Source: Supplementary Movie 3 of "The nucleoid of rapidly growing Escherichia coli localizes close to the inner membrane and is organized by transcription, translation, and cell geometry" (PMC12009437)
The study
The authors use super-resolution microscopy of fixed cells and live-cell imaging to examine how the E. coli nucleoid (the chromosomal DNA mass) is arranged inside the cell, with and without drugs that block cell wall synthesis, transcription, translation or other processes.

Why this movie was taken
It is a live-cell companion to the fixed-cell images, with no drug mentioned. The cells (strain CS2, MG1655 background) carry two chromosomal fusions: H-NS-mScarlet-I (red), a nucleoid-associated protein marking the nucleoid, and MreBsw-sfGFP (cyan), a cytoskeletal protein of the membrane-associated elongasome (cell wall elongation machinery). Cells were on agar pads at room temperature; the growth medium for this movie is not stated. Confocal time series, denoised and corrected for photobleaching, shown as a 3 × 3 grid of separate fields. Printed clock 0 to 495 s; 100 frames, so about 5 s apart. Scale bar 2 µm.

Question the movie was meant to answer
How are the nucleoid and MreB signals distributed in living cells, and what, if anything, changes over several minutes?

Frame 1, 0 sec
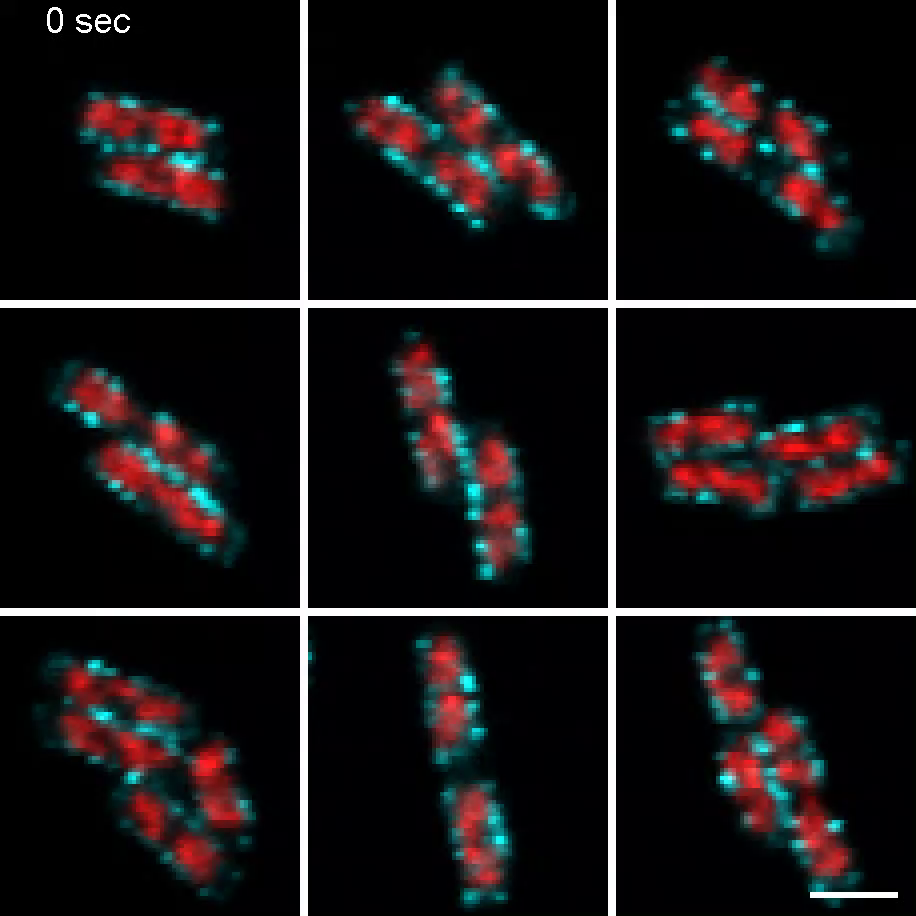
Each of these E. coli cells keeps its chromosome as a nucleoid without a membrane around it, folded by supercoiling, by crowding from ribosome-rich cytoplasm and by proteins such as H-NS, which binds and bridges AT-rich DNA. At the inner membrane, short MreB filaments organize the elongasome, whose enzymes insert new peptidoglycan along the side wall. In other work these filaments travel around the cell's circumference, driven by wall synthesis itself. The movie asks how DNA and elongation machinery are arranged in living, undrugged cells, and whether that arrangement holds over minutes. Any link between them could be indirect, for example through transcription and translation of membrane proteins that tether DNA to the membrane.

At the start, the cells sit in small clusters, probably recent sisters. H-NS fills the cell interior but leaves the poles and the gaps between end-to-end neighbours largely free. Many nucleoids have two lobes or are already separate masses, consistent with chromosome segregation under way, and H-NS is uneven within lobes. MreB lies around the nucleoids as discrete patches along the cell edges, with weaker signal at some poles. Bright MreB between side-by-side cells probably combines two adjacent membranes. One frame cannot show whether patches move or nucleoids reshape.

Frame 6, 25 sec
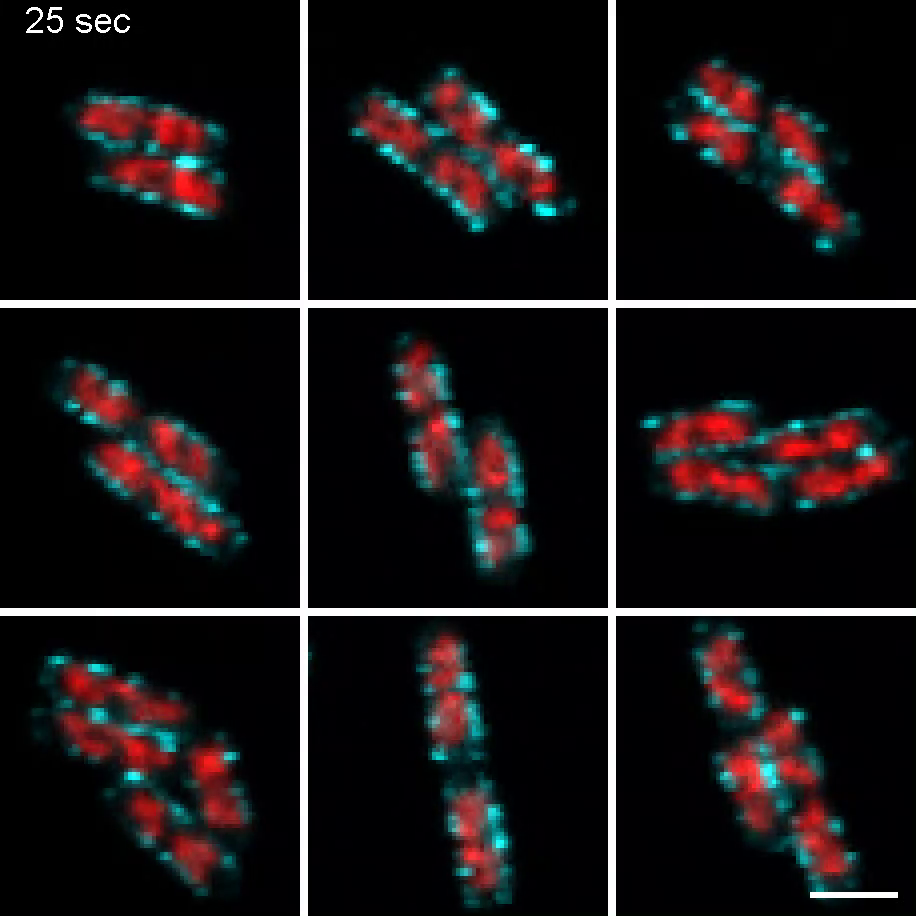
MreB redistributes along the cell envelope within tens of seconds, while the nucleoids hold their overall positions. The strong MreB signal between the side-by-side cells of the left middle-row field weakens. In the top middle field, patches brighten along the outer side of one cell and near the end of its neighbour. Turnover is uneven, because the bright MreB patch between the paired cells of the top left field stays throughout.

MreB filaments moving around the circumference would enter and leave a thin optical section through the cell in this way, and in other work they travel at roughly nanometres to tens of nanometres per second, which fits the timescale. Filament assembly and disassembly, or small focus shifts, could contribute; no patch can be tracked around a cell here.

H-NS keeps the same lobes and gaps. Its intensity within lobes shifts slightly, perhaps from local DNA motion, but this is close to frame-to-frame flicker. No nucleoid visibly divides or moves to the envelope.

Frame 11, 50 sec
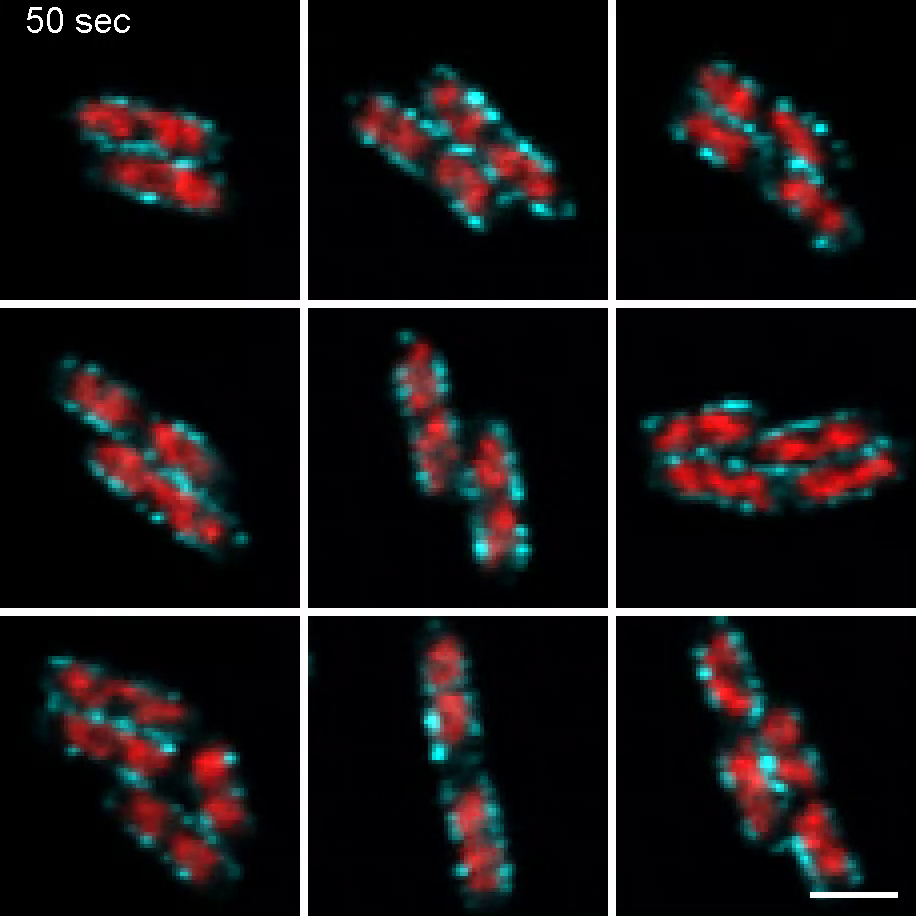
MreB keeps exchanging along the envelope, and individual patches now last from about ten seconds to most of a minute. The bright patch between the paired cells of the top left field, which had seemed stable, fades within about 10-15 s. The one between the neighbouring right-hand cells of the right middle-row field also fades. In the upper cell of the bottom middle field, strong patches form along one side wall from about 40 s as those opposite weaken. This is probably not one filament crossing over: half a circumference in under 25 s would need more than the usual MreB speed, so different filaments more likely entered and left the optical section. The patch between the side-by-side cells of the bottom right field persists.

The nucleoids keep their positions while H-NS shifts only slightly within them. In the upper left cell of the right middle-row field, H-NS between the two lobes stays at about half the lobe level, so segregation makes no measurable progress there over these 25 s.

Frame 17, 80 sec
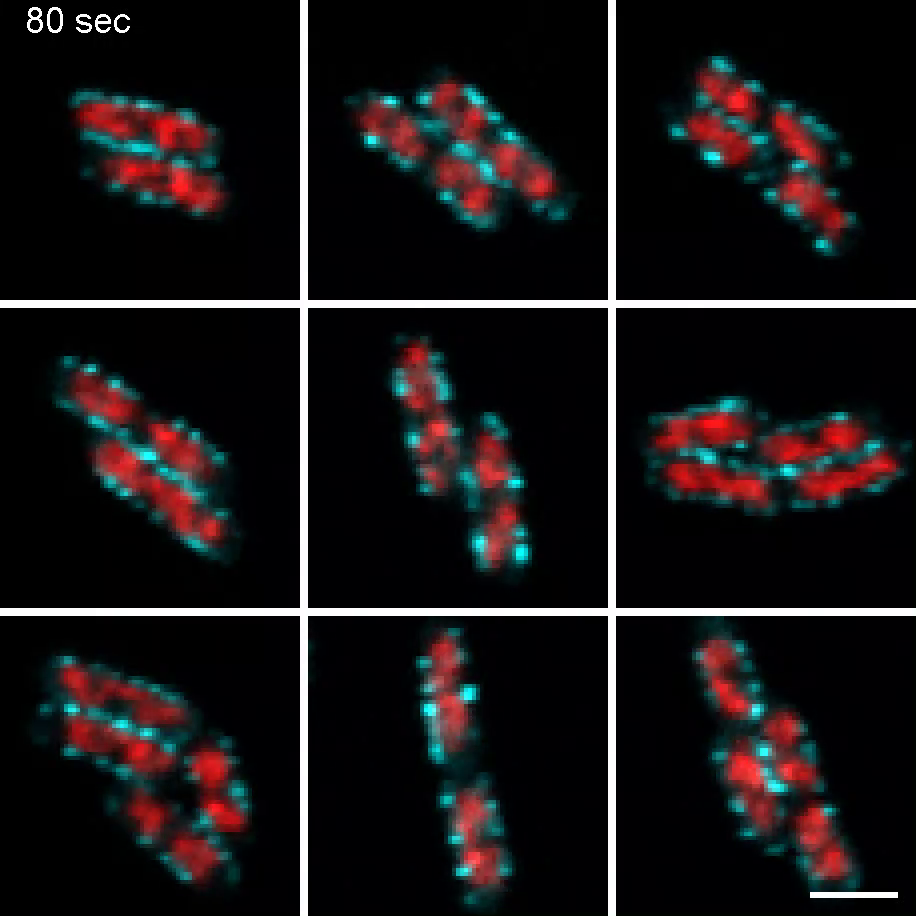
MreB keeps renewing its pattern along the envelope without a lasting change in its overall arrangement. In the top middle field, the strong signal along the outer side of the right-hand cells persists to about 65 s, then breaks into weaker patches, while MreB brightens between the neighbouring cells from about 65 s. In the upper cell of the bottom middle field, a patch appears on the opposite side wall by about 70 s although MreB remains on the first. Both walls can therefore be occupied together, as expected if many short filaments move independently, although assembly in place is also possible. Between the side-by-side cells of the bottom right field, the single strong patch breaks up by 55-60 s and two smaller ones take its place along the contact, so the contact keeps MreB while its patches are replaced.

H-NS stays within the same nucleoid territories. In the right-hand cell of the bottom left field, however, H-NS in the gap between the two lobes falls to about 40% of the lobe level, from about 55% at 50 s, a possible sign of sister nucleoids drawing apart.

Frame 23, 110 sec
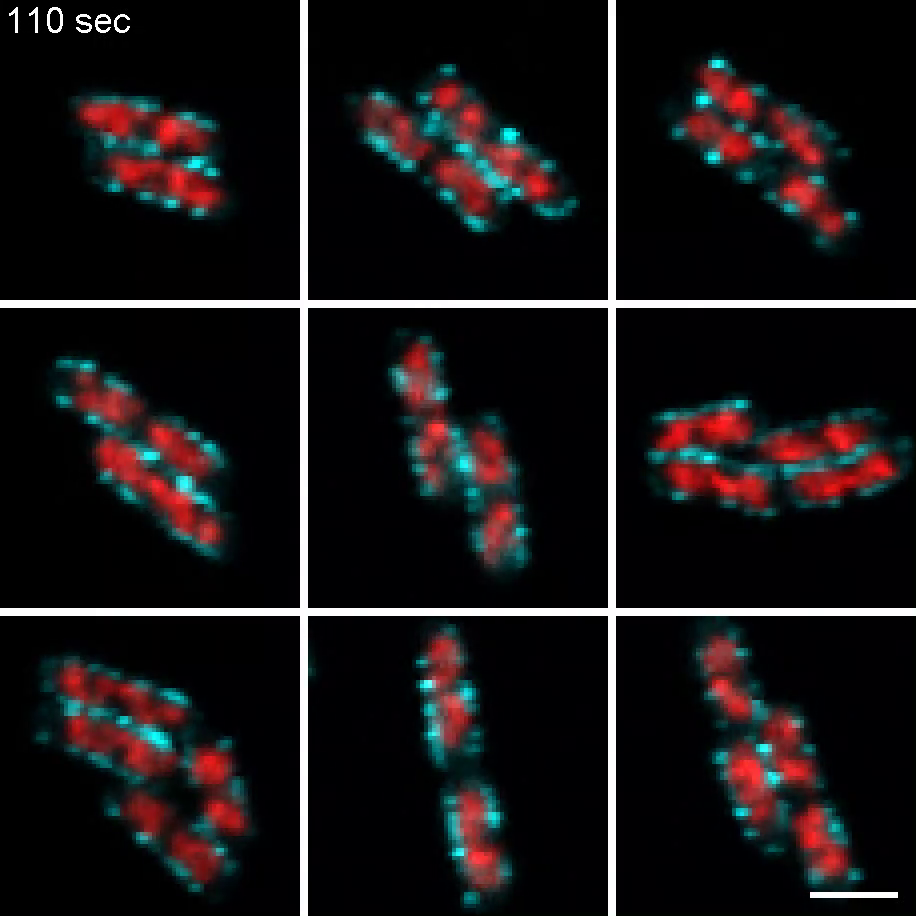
MreB continues to turn over locally, and neighbouring stretches of envelope behave differently. In the central field, strong patches flanking the lowest nucleoid at 80 s are still visible around 95 s but largely gone by 110 s, while MreB brightens between the two neighbouring cells farther up. Between the side-by-side cells of the left middle-row field, one patch persists throughout and a second becomes strong only by about 105-110 s. This fits short filaments moving or assembling independently, rather than a cell-wide rearrangement.

In the upper cell of the central field, MreB persists along both side walls, and faint MreB signal overlaps the nucleoid between them. Probably this comes from filaments on the membrane above or below the DNA, blurred into the optical section, rather than MreB inside the nucleoid.

H-NS keeps the same territories and internucleoid gaps. Losing a strong MreB patch beside a nucleoid produces no obvious shift of that nucleoid, so individual patches do not visibly hold it in place on this timescale; weaker or indirect links remain possible.

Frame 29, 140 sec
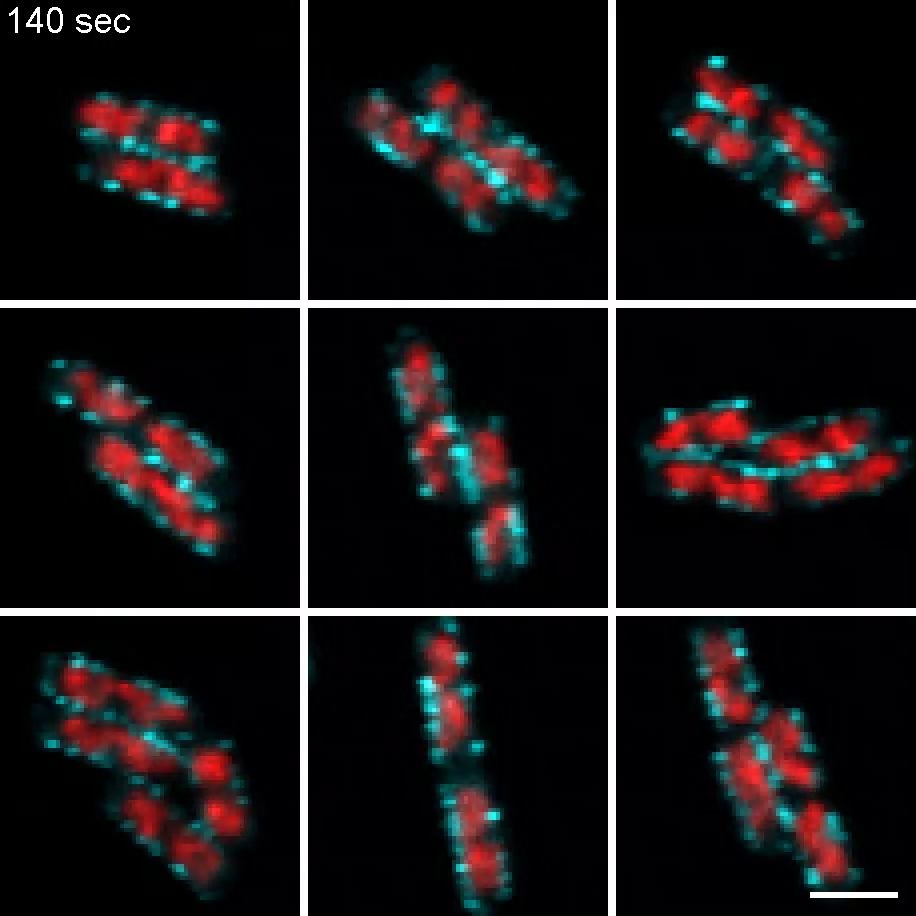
MreB keeps leaving some stretches of envelope while remaining concentrated at others, so the pattern renews piece by piece. In the top middle field, a patch on the outer side of the right-hand cells fades over about 10-15 s, while MreB between the neighbouring cells persists. In the central field, the compact signal between the two cells lengthens by about 125 s into a band that lasts to 140 s. Because MreB filaments run mostly around the circumference in other work, this band is probably several unresolved filaments spread along two adjacent membranes, not one long lengthwise filament.

The two patches that took over the contact between the side-by-side cells of the bottom right field at about 65-70 s weaken by 140 s, after roughly a minute. MreB meanwhile strengthens along the upper cell there.

H-NS keeps its overall territories, but some gaps between lobes deepen. In both left-hand cells of the right middle-row field, and again in the right-hand cell of the bottom left field, H-NS between the lobes drops relative to the lobes, probably slow sister-nucleoid separation; a slight focus change would be expected to affect all cells alike, and most others do not change.

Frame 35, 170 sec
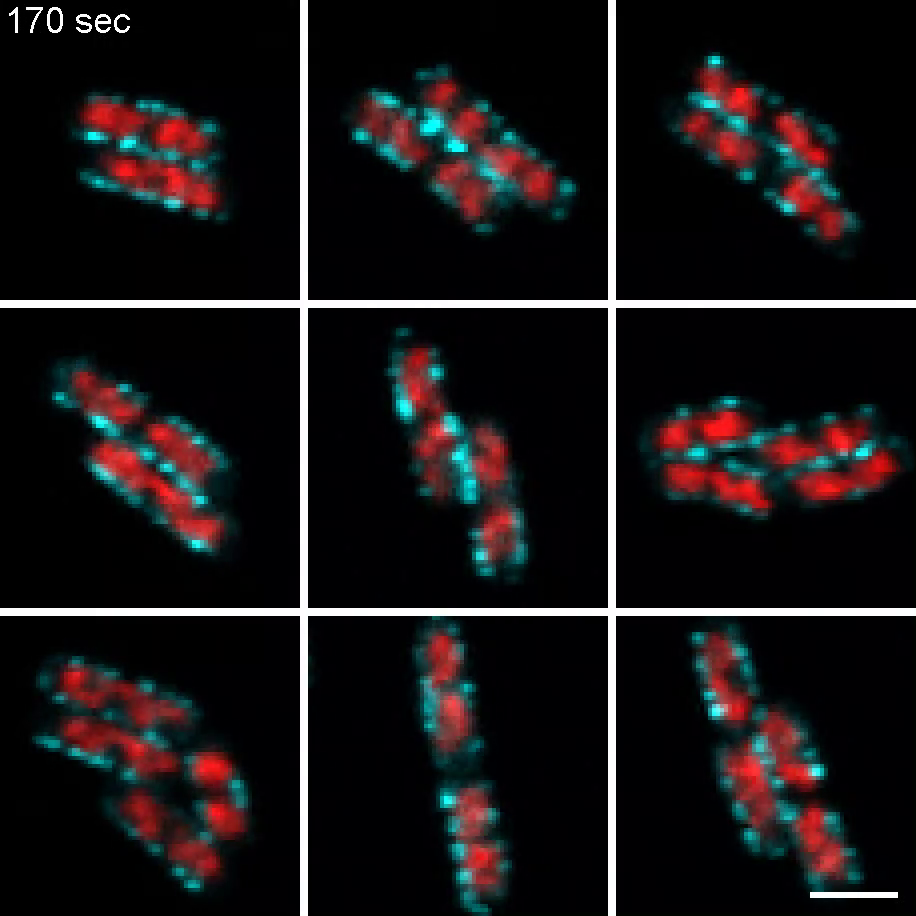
MreB continues to exchange between stretches of envelope, and one cell now hints at how. In the upper cell of the central field, the MreB haze over the nucleoid thins while a strong patch builds on one side wall by about 155 s and stays to 170 s. Filaments moving around the circumference, from membrane above or below the DNA to the side wall, could do this. At the 11-14 nm/s measured in other E. coli work [PMC7719821], 15 s covers only about 0.2 µm, so such filaments must already have been close to the edge. It also supports the earlier reading that MreB overlapping DNA lies on the membrane. Assembly at the wall remains possible.

Elsewhere, MreB in the top left field becomes strong again between the paired cells, so a vacated stretch of envelope can be reoccupied. The strong side-wall patches in the upper cell of the bottom middle field largely fade.

H-NS keeps its lobes as MreB rearranges around them, so nucleoid position appears far more stable than individual MreB patches.

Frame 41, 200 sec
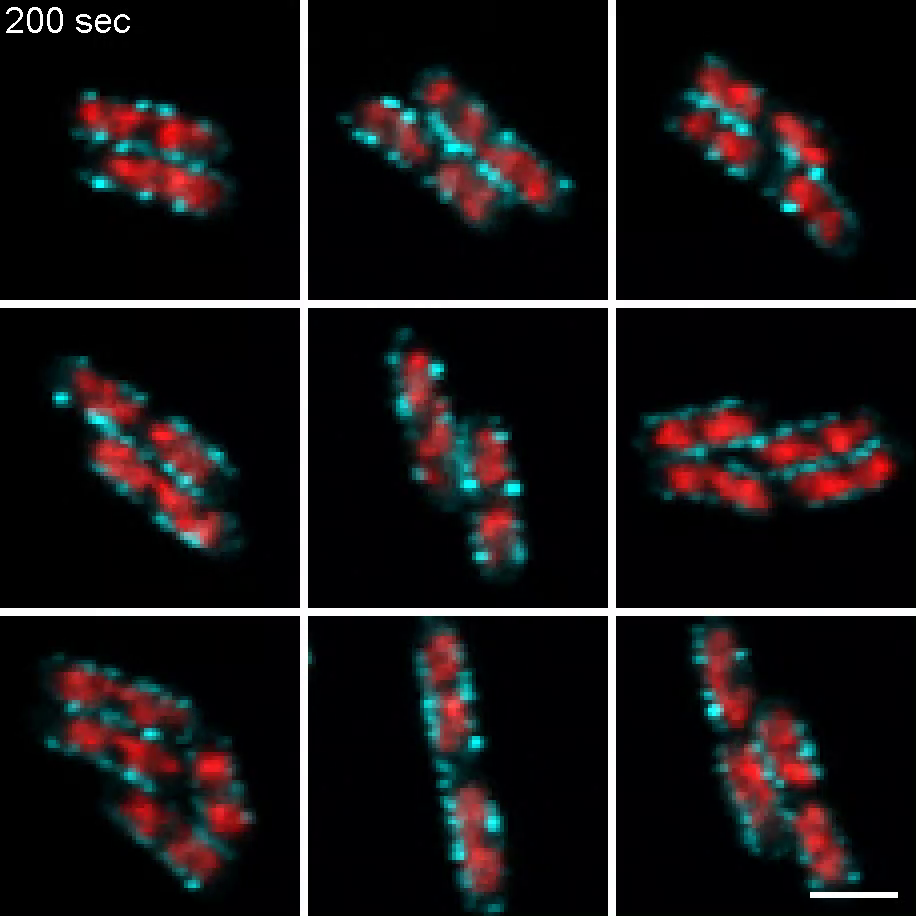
MreB builds new strong patches at nucleoid-poor stretches of envelope as well as beside the DNA, so a local concentration does not seem to need a nucleoid lobe directly next to it. In the bottom middle field, a faint patch near the lower end of the upper cell appears by about 175-180 s and strengthens through 190 s. In the central field, another forms near the lower end of the right-hand cell by 185 s and is strong by 190-195 s. Both gain signal over about 10 s without visibly sliding along the cell.

Circumferential travel now has support beyond single patches. Across ten cells over these 200 s, MreB that is strong on one side wall tends to be followed by MreB at the same level on the opposite wall about 100 s later, as expected if filaments pass over or under the nucleoid in a half turn. Any one patch could still assemble in place.

The band between the two central-field cells persists to about 195 s, then weakens except at its lower end, supporting several independent filaments.

H-NS keeps its territories, but the gap between the lobes of the upper bottom-middle cell has deepened since 140 s.

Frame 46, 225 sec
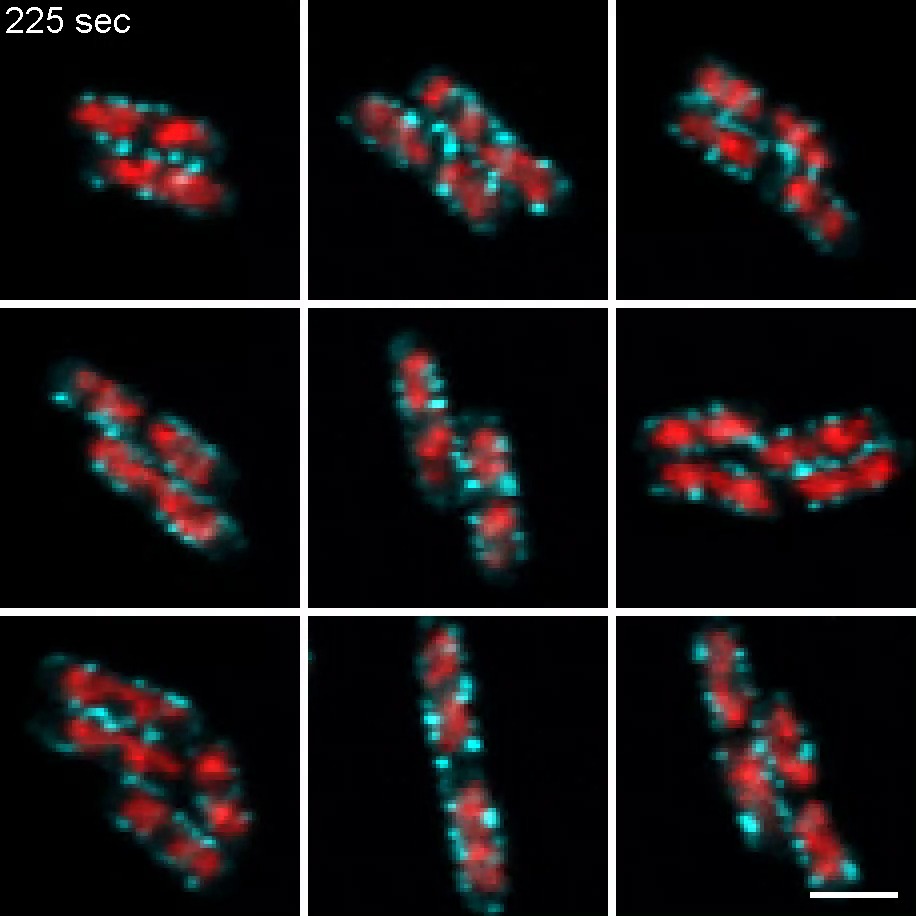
MreB reorganizes piece by piece, and the break-up of one long band suggests how such bands are built. In the top middle field, the nearly continuous MreB band between the neighbouring cells at 200 s resolves into separate patches by about 210-215 s, while new ones strengthen near the outer end of the right-hand cell. A single lengthwise filament would be less likely to fragment this way than several short filaments on adjacent membranes leaving the optical section at different times, though disassembly could do the same. MreB haze over the nucleoids rises in most fields together from about 205-210 s, so a slight focus change probably adds to what is seen here.

In the bottom right field, the upper cell's long-lived side-wall patch fades, and by 225 s strong MreB occupies the nucleoid-poor lower end of the left-hand middle cell. The patch near the lower end of the upper bottom-middle cell persists, so envelope away from bulk DNA can hold MreB for tens of seconds.

H-NS keeps its territories. In the upper central-field cell, the gap between lobes looks clearer by 225 s, with MreB on the side wall nearby; one such coincidence shows neither segregation nor coupling.

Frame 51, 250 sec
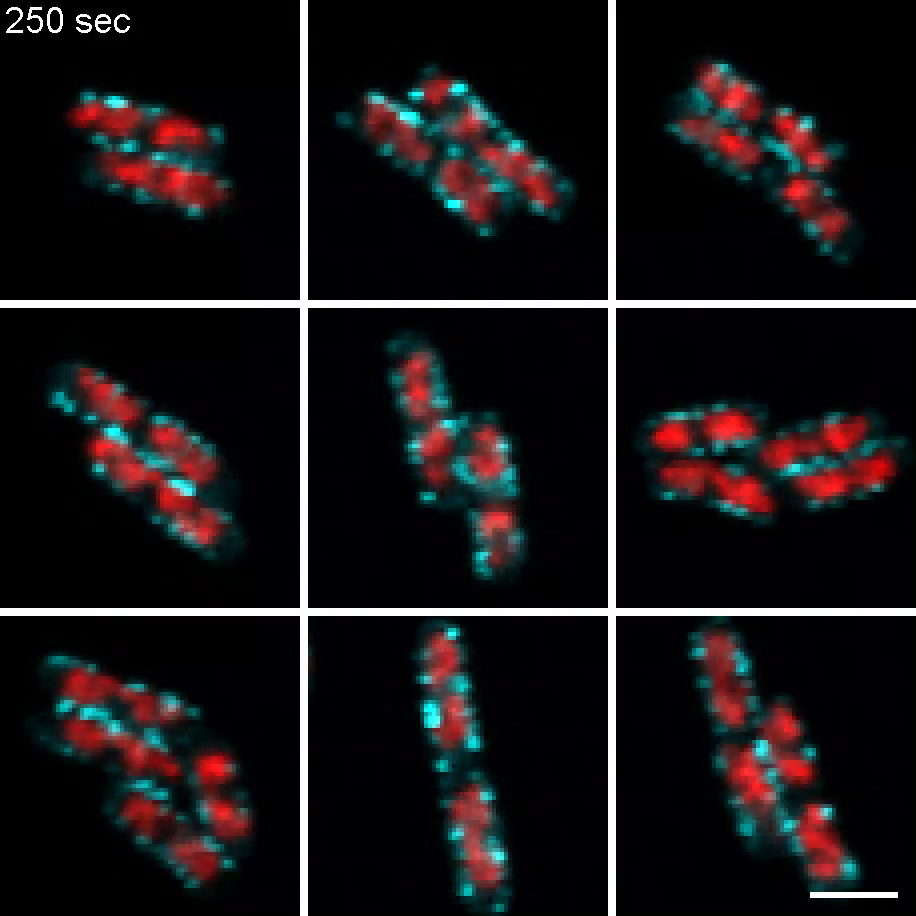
MreB keeps changing sites, and patches at nucleoid-poor ends have different lifetimes. The strong patch at the lower end of the left-hand middle cell in the bottom right field lasts to about 235 s, then weakens, while the one near the lower end of the upper bottom-middle cell persists. In that upper cell, MreB on the opposite side wall grows from about 235 s into a large patch still present at 250 s. Several filaments probably converge there by circumferential motion or assemble in place, because the patch broadens more than a single diffraction-limited spot would.

In the central field, the compact patch near the lower end of the right-hand cell gives way to a weaker haze beside and below its nucleoid. Filaments passing onto membrane above or below the section could do this, but MreB haze is raised over nucleoids in most fields at this time, so a small focus change probably contributes.

A nucleoid now visibly divides: in the lowest cell of the left middle-row field, H-NS between its two halves falls from about 55% to 37% of the lobe level. The gap in the upper left cell of the right middle-row field also deepens, to about 30%. The upper central-field cell loses its strong side-wall patch, yet its nucleoid stays in place, again arguing against visible anchoring by individual patches.

